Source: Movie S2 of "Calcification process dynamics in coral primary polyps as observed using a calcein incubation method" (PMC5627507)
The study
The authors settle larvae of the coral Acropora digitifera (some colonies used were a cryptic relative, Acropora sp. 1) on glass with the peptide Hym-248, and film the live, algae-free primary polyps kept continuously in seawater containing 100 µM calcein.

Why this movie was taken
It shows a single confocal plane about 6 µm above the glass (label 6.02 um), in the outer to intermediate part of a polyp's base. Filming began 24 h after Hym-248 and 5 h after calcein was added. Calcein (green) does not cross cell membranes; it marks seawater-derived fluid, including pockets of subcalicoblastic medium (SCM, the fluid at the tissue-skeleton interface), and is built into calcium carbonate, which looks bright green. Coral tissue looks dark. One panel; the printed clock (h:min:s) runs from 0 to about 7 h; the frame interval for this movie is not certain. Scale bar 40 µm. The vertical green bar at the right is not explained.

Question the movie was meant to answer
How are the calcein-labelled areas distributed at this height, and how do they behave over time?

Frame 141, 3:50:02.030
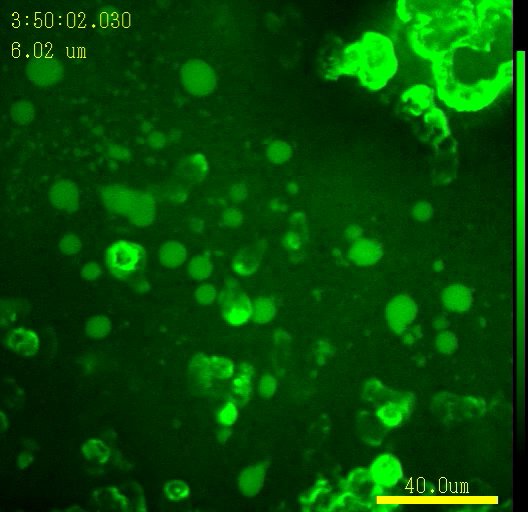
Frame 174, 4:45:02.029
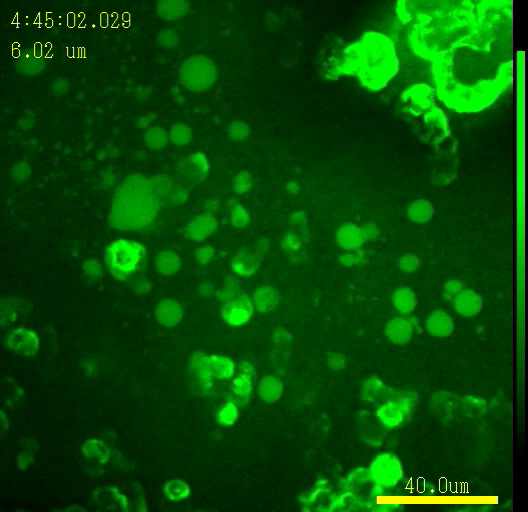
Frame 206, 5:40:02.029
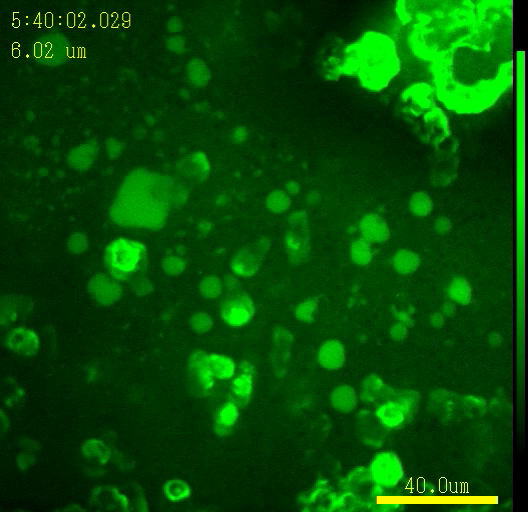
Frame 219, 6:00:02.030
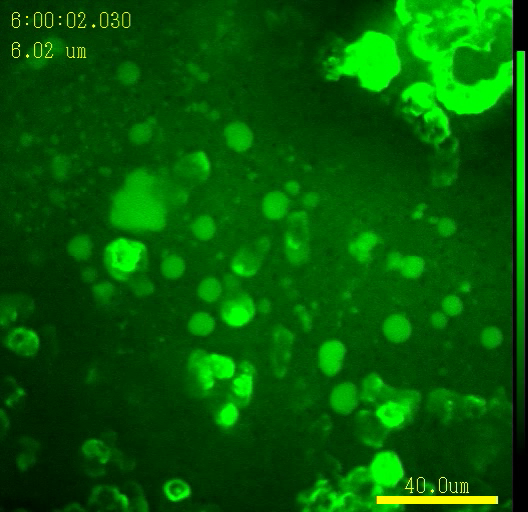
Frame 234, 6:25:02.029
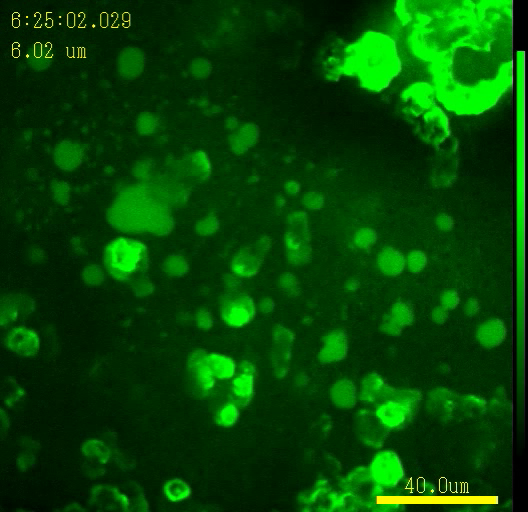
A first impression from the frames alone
The largest fluid body forms, collapses and rebuilds beside growing mineral-like bodies, with a blocky outline. Frames: an elongated mass at 3:50 becomes a cluster at 4:05, a blocky body by 4:20-4:45, persists to 6:25, is a small ragged patch at 6:30-6:35 and a broad low body again by 6:45-7:00. It is angular or peaked, unlike the round pockets, and lies between fixed bodies, one of which clearly thickens over the same period. Inference: this may be an SCM space bounded by young crystals and overlying epithelium, filled by pockets joining it and emptied by pressing, rather than an oversized vesicle. If so, it would be a candidate place where pocket fluid meets mineral. Adjacency alone does not show delivery.

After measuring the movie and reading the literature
Coral fluid pockets empty faster than they fill
In one very young coral, a large blocky body of seawater-derived fluid formed as smaller pockets came together beside growing mineral, lost about 70% of its visible area within five minutes and partly rebuilt, while a thin dark gap separated it from the mineral body it was said to touch.

What cannot be settled comes first. The film is one plane of one polyp, without a membrane label, so I cannot show that fluid volume left, that the body was closed, or what drove the change.

Beneath a newly settled coral, seawater-derived fluid lies in pockets among the skeleton-forming cells. The first reader singled out the largest pocket in this film, and it is there. From about 3:50 small pockets gather and appear to join, making one blocky body by 4:20. Fluid area at the site was 344 um2 at 6:25, 103 um2 five minutes later, and 185 um2 at the end: one collapse and a partial rebuild. Fixed mineral nearby stayed in place and sharp. Haze rose at the same step, but the drop survives background subtraction at three thresholds, and only 9% of pockets dropped then, against a mean of 4.5%.

Two parts of the description change. The site had lost fluid on three earlier steps, as separate or partly joined pockets. And the body does not touch the thick-rimmed mineral here: a dark gap was present at 40 of 40 time points along the strip measured. In Movie S1 crystals sit within large pockets.

Delivery of fluid to mineral is not shown. The mineral edge facing the body advanced most, but no faster beside the body than before it formed, and a comparison across other bodies was inconsistent. Toward the elongated bright-tipped body, a line profile hints at continuity and a fixed box mostly does not.

The better-counted result concerns ordinary pockets in this film: 80 abrupt losses against 11 abrupt gains in 1,951 pocket-steps, 75 against 10 without this site. Among pockets above 150 um2 there were only 3 losses and no gains, 2 of them at this site, so I do not claim the rule for large pockets. In Movie S1 losses also outnumbered gains, but that count is contaminated by growing mineral and tissue movement.

My best reading, at 0.6, is a group of contractile pockets that came together and then emptied or broke up. Movement out of the plane (0.2) and an opening onto mineral (0.15) remain. The paper already reports small pockets contracting and recovering and large ones persisting; Fig. 3B shows the former and Fig. 2 blocky large pockets. What is left as new is one collapse of a merged body and the loss/gain count. Six searches found nothing closer among open papers. A fast z-stack with a membrane dye would decide.

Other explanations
(1) Movement out of the 6-um section, without volume loss, 0.2. For: one plane only; tissue could shift locally. Against: fixed mineral unchanged; simple back-and-forth movement does not readily give 80 losses v 11 gains. Not excluded. (2) An SCM space open onto young mineral (first reader), 0.15. For: toward the elongated bright-tipped body no clear gap is resolved, and the line profile there fell with the mass at 6:25-6:30 (about 66 to 31); the rimmed body's facing edge advanced most (4.7 to 7.3 um, v 3.4 to 4.6 bottom, 3.5 to 5.2 right, none left). Against: a fixed box on the lobe fell only 52 to 41; dark gap beside the rimmed body at 40 of 40 time points (one strip, one plane); the facing edge was no faster beside the mass (about 0.34 um/h, 4:00-6:30) than before (about 0.45 um/h, 0:30-3:30), with saturation affecting these edges; growth v fluid occupancy across bodies had no consistent sign (rho -0.8 to +0.8). (3) Imaging artefact, 0.03: repeats removed, haze subtracted, three thresholds agree, though haze changed at the same step. (4) Giant intracellular vesicle, 0.02: reported anthozoan macropinocytic vesicles are 0.35-0.6 um, this is about 20 um.

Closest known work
Nearest: PMC5627507 (source, opened, text read): contraction and recovery of small SCM pockets, same film. Left as new: one merged body of intermediate size (about 20 um) that collapsed in one 5-min step, and the count that abrupt losses outnumber abrupt gains. PMC5241827 (opened at passages): same group of corals; SCM pH oscillations and waves after acidification, paracellular dye entry; no volume change in those passages. PMC3103511 (opened at passages): Stylophora; SCM compartments, crystals always in contact with tissue, which fits a cell layer in the dark gap but does not prove it. PMC7032929 (opened at passages): macropinocytosis, vesicles 350-600 nm. Six searches found no other paper on pocket filling and emptying; open papers, titles and abstracts only.

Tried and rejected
Ratio-to-background thresholds: haze is additive, so replaced. First segmentation sometimes picked the rimmed body; discarded. Field-wide synchrony: not shown, though three of four site drops are slightly above the mean. Faster mineral growth beside the mass: not seen. Growth v fluid occupancy by sector: inconsistent, many tiny or mis-segmented bodies, so neither support nor a clean negative. Movie S1 loss/gain count: losses outnumbered gains in every size class (445 v 146, 67 v 37, 29 v 10, 21 v 16, 16 v 7) but contaminated, so used neither as a repeat nor as a negative. S1 area tracks with least step ratio 0.76-0.90 exist, but others fell to 0.50-0.70 and a full collapse would break a track. My claim that the large body 'follows the rule' was withdrawn: too few events. Registration at 0:00 failed and was poor to 1:00.

